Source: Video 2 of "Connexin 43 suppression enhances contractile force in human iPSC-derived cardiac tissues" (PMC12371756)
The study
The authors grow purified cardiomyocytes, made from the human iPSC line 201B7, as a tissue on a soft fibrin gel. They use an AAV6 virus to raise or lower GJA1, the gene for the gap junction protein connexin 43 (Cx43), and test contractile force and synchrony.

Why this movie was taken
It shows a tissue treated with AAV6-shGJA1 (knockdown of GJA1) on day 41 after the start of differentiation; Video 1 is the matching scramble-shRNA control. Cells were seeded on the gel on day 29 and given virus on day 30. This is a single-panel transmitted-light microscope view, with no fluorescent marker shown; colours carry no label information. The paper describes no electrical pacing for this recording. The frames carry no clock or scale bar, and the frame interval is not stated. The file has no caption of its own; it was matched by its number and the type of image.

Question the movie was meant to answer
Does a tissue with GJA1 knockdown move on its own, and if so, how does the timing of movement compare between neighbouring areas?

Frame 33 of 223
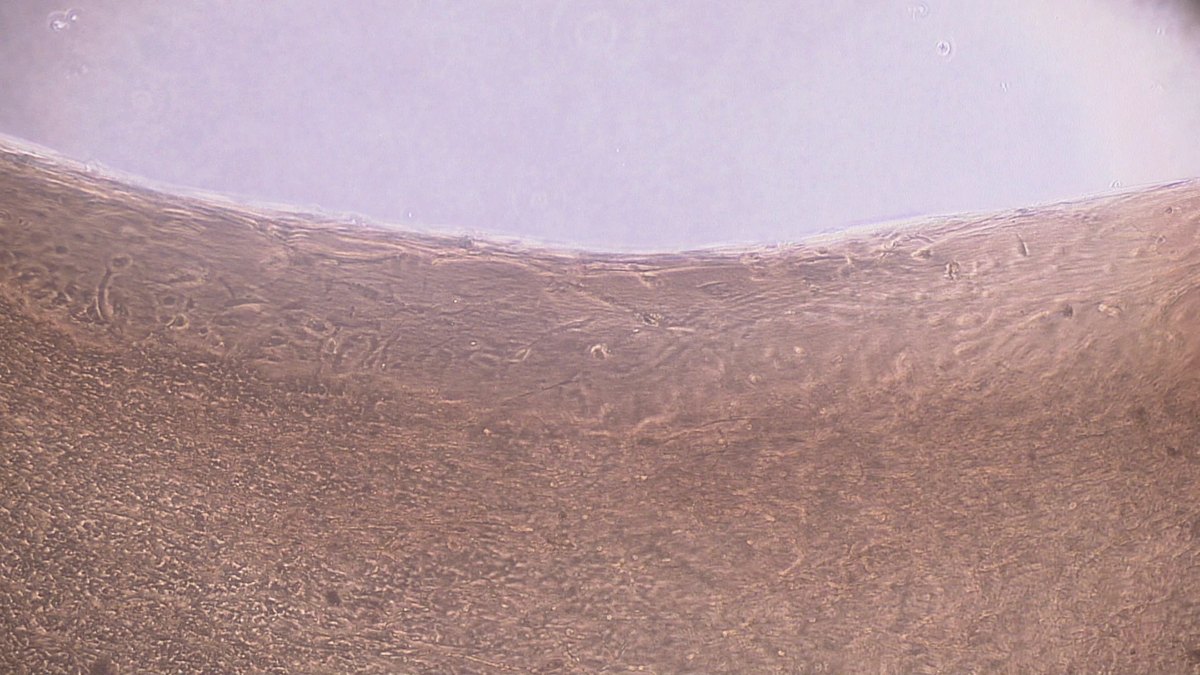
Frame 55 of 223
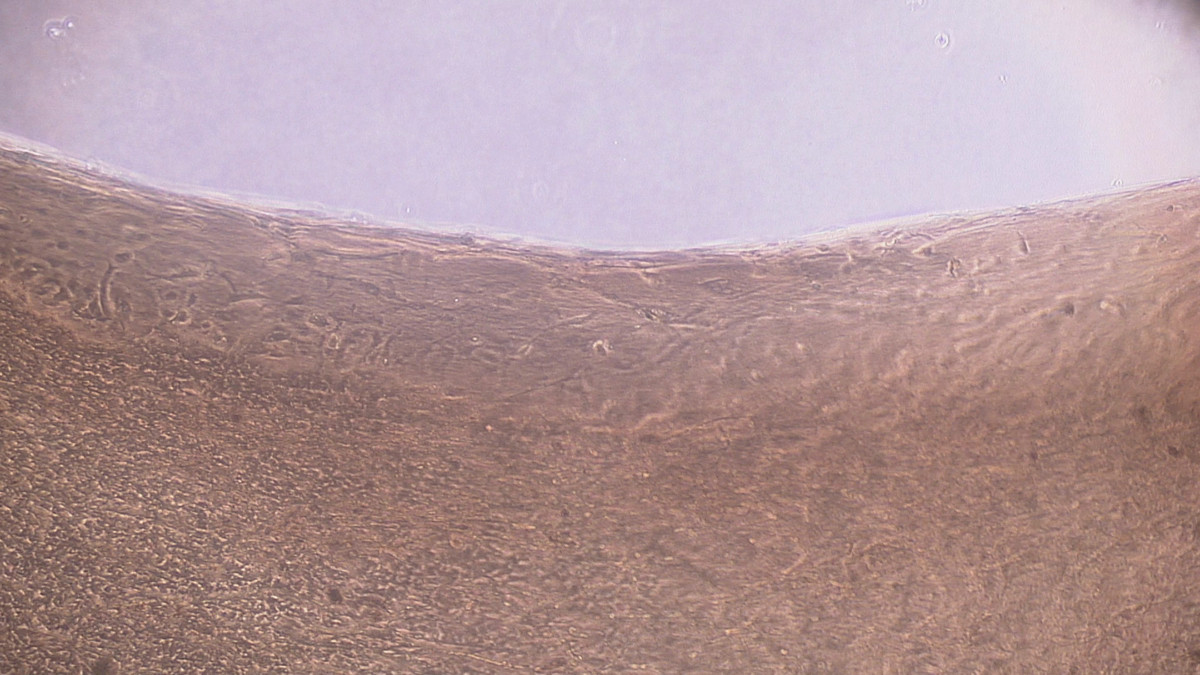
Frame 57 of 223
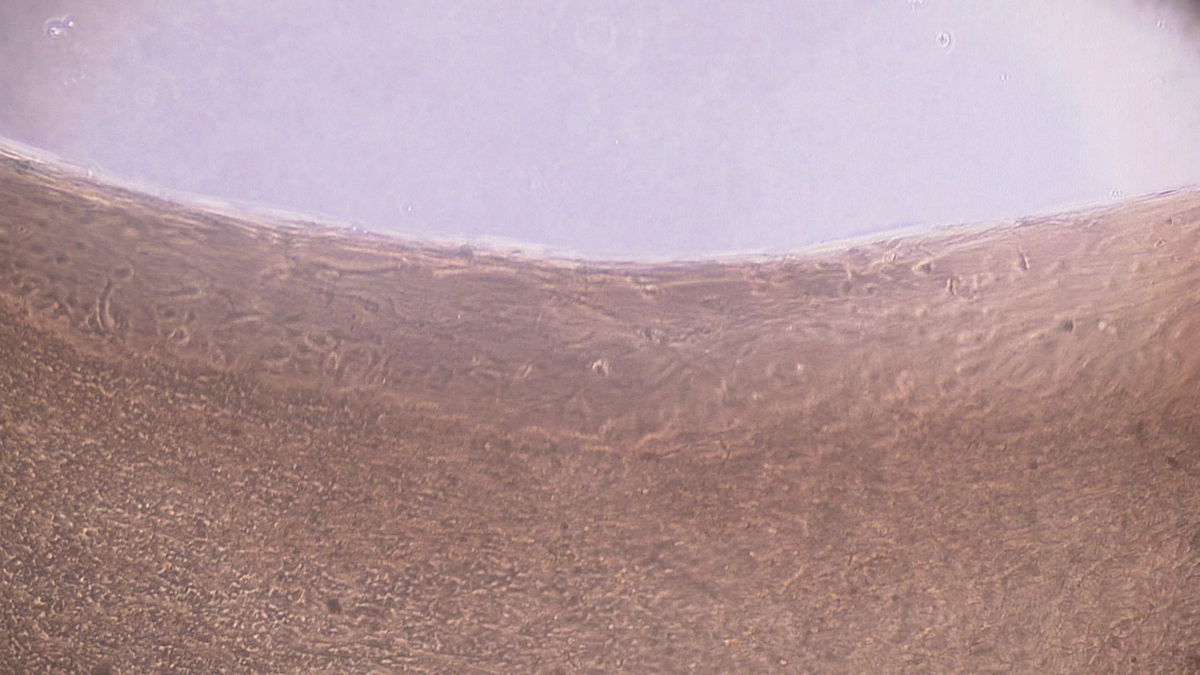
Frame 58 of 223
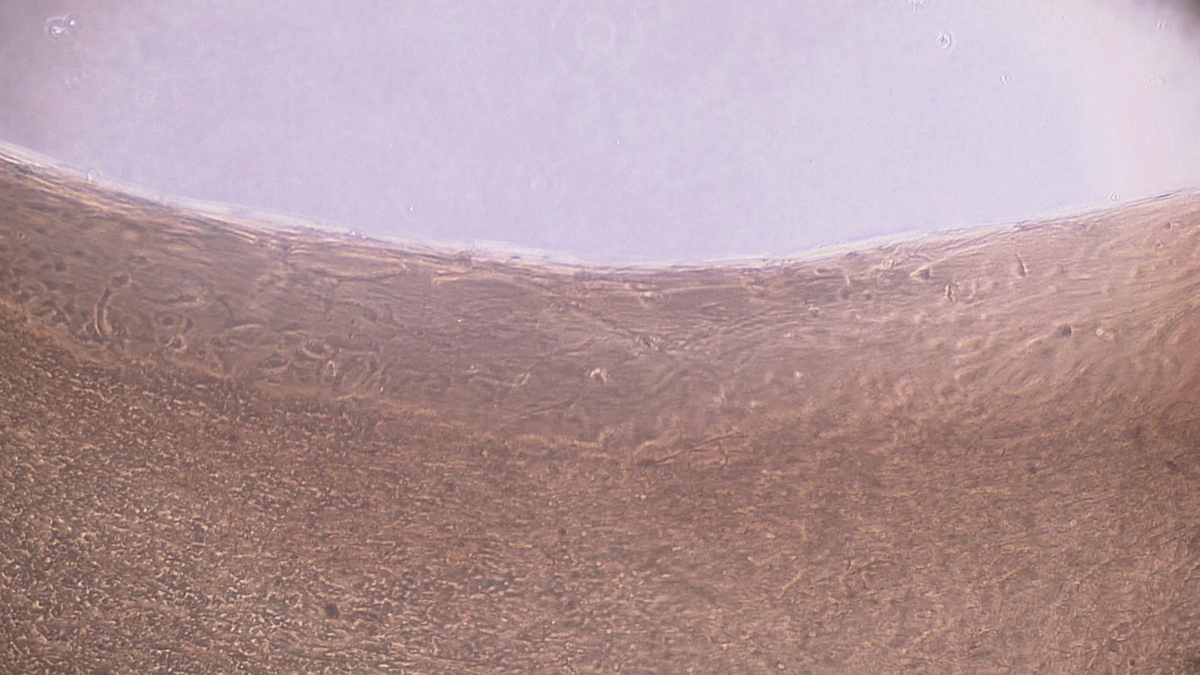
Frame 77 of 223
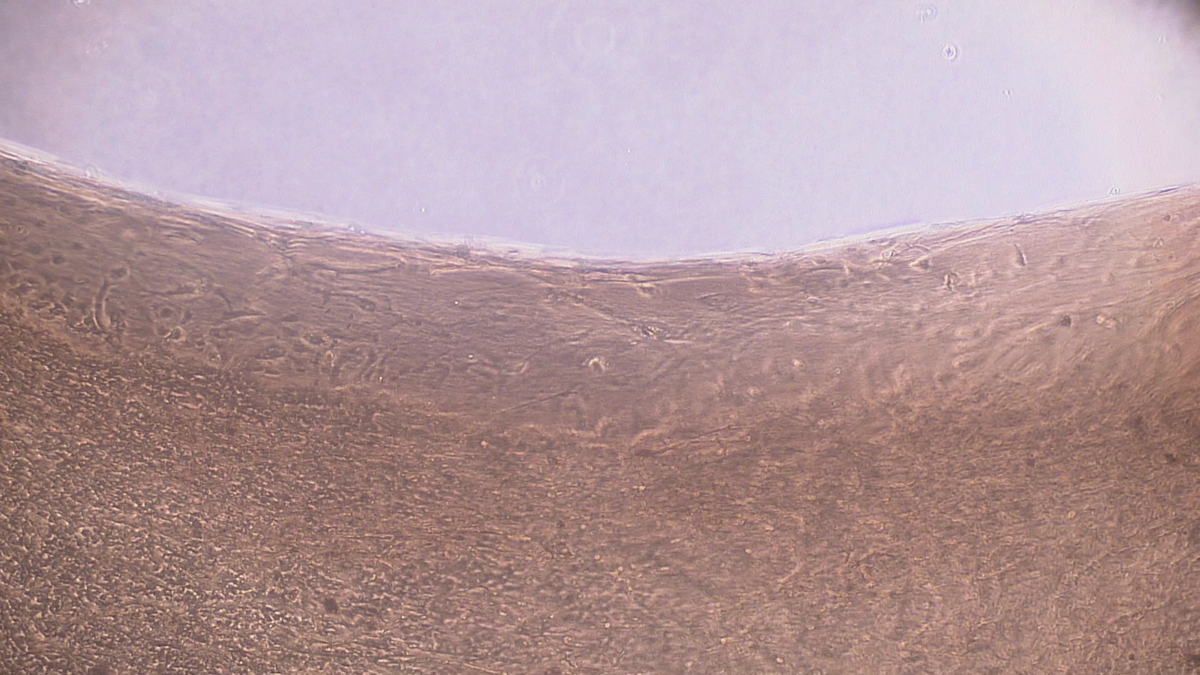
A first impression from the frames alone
The late event falls close to half of the beat cycle, so the right side may beat twice for each main beat. Seen in frames: main onsets are near 55, 113 and 170-171. The stalls or twitch centre on about 24-27, 83-85, 140-143 and 200-203, so they lie roughly midway through an interval of about 58 frames, with no visible drift in phase. Established knowledge: poorly coupled cardiac regions can lock at 2:1, with every second impulse from a fast region blocked at its exit. Inference: a focus on or beyond the right side could fire about every 29 frames and capture the sheet only on alternate firings. That would also explain why the right led the first two main beats. A triggered event at a fixed delay after each beat fits equally well, and the contraction behind a stall may start a few frames before the stall itself. An unrelated free-running pacemaker is less likely because the phase holds.

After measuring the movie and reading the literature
Mid-beat slowdown, one late right-sided pull
In one lab-grown heart sheet with reduced connexin 43, relaxation slows about halfway through all four filmed beats, but the right side clearly pulls again after only one of them, so the film does not show that this side beats twice for each main beat.

What could not be tested comes first. The movie has two complete cycles and four relaxations, no voltage, no pacing at other rates and no view beyond the right edge. It cannot establish a 2:1 rhythm.

The sheet beats on its own, with main upstrokes near frames 55, 113.5 and 170.5 and a beat already under way at frame 1. In 4 of 4 beats relaxation slows to about a quarter of its fastest rate, near frames 26, 84, 143 and 200, and then speeds up again. This is about 29 frames after each main onset, close to half of the 57-58 frame cycle, so the first reader's timing is right. In the scramble control none of the 4 beats tested slows this way.

Two corrections matter. The slowdown spans the whole sheet. And the late events are not alike: clear re-shortening at the right edge follows 1 of 4 beats, beat 4, at 0.65-1.11% in all five edge columns. After beats 1-3 it is at most 0.16%, overlapping the 0.10-0.13% of one control edge column. Only in beat 4 does the right side move past rest, by about 0.7 px. The extra motion points to the right edge. That active tissue there, or beyond it, did the pulling is inferred; the visible strip may be passive.

Beat 4 also began about one frame early with less of a right-sided lead. This is a single coincidence.

Against a 2:1 focus: three of four beats show no clear second contraction, the right's lead was reduced in beat 4 itself, and the pull came roughly 3-5 frames later than in earlier cycles, when a steady focus predicts about one. The later pull also counts against a strictly fixed delay. Power at twice the beat frequency, the proposed check, does not discriminate: 0.41-0.43 here, 0.37-0.39 in the control. I give 2:1 about 10%.

Beats 1-3 are adequately explained by uneven or two-phase relaxation, known in hiPSC cardiomyocyte sheets (PMC7511828). Both calcium movies, including scramble, show a two-speed decay. Beat 4 probably includes some late active pull, cause unknown.

The source paper does not report this. It calls the video synchronous and measures only the first peak. Its Figure 3 traces look smooth, which counts against a general knockdown effect. Supplementary figure images were not opened, only their legends. What remains as new is one late right-sided pull in one tissue; its link to Cx43 is untested.

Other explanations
(1) 2:1 locked right-sided focus, about 10%. For: phase near 0.5 in 4 of 4; right leads beats 2-3. Against: clear re-shortening after only 1 of 4; the right-sided lead was reduced in beat 4, the one followed by the clear pull; that pull came about 3-5 frames later, when a steady focus predicts about 1. Neutral: a 1:1 event at fixed delay gives the same phase. (2) Event at fixed delay after each beat: slowdown centre fits in 4 of 4, but the rightward pull in beat 4 is later than a fixed delay predicts. (3) Asynchronous or two-phase relaxation only: enough for beats 1-3, about 15% for beat 4, where an abrupt pull past rest is hard to explain; but sudden release of a neighbouring region could mimic part of it. Two-phase relaxation is known in hiPSC cardiomyocyte sheets (PMC7511828). (4) Free-running separate pacemaker, about 5%: slowdown phase holds, but over only four beats. (5) Tracking or file artefact, under 3%: strain rest noise 0.006-0.008%, result holds in column and row subsets, no exactly repeated frames.

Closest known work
Nearest opened: PMC7511828 (passages): hiPSC cardiomyocyte sheets have fast and slow relaxation peaks, contraction starting at several sites, and relaxation patterns that depend on the activation site. Same: two-phase relaxation, site dependence. Different: ordinary sheets on electrode arrays, and no late re-shortening in the passages read. Left as new: one right-sided re-contraction in one knockdown tissue, not a new principle. PMC12900431 (opened, passages): 2:1 locking of sinus and ectopic pacemakers in models using phase-response curves from hiPSC cardiomyocyte spheroids, fitted to patient ECGs; same proposed mechanism, no sheet or motion. PMC8828044 (opened, passages): locally paced engineered heart tissue is dyssynchronous and weaker; no second contraction in the passages read. PMC12371756 (opened): source. PMC13271624 (not opened, abstract opening only): Cx43-enriched vesicles improve synchrony, the reverse manipulation.

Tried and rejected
2f power as a 2:1 test: rejected, the control scores nearly the same. Event timing to separate a fixed delay from 2:1: only two complete cycles and about one-frame precision. Calcium movies: no local extra rises, but a different culture. Global frame difference: shows the second phase, cannot locate it. Right edge by eye: too subtle. Unreliable tracking in the top thin band and the row at y=628 was left out of strain fits. My first draft called the slowdown a near halt and gave late activity in every beat about 50%; both were too strong and are narrowed here.

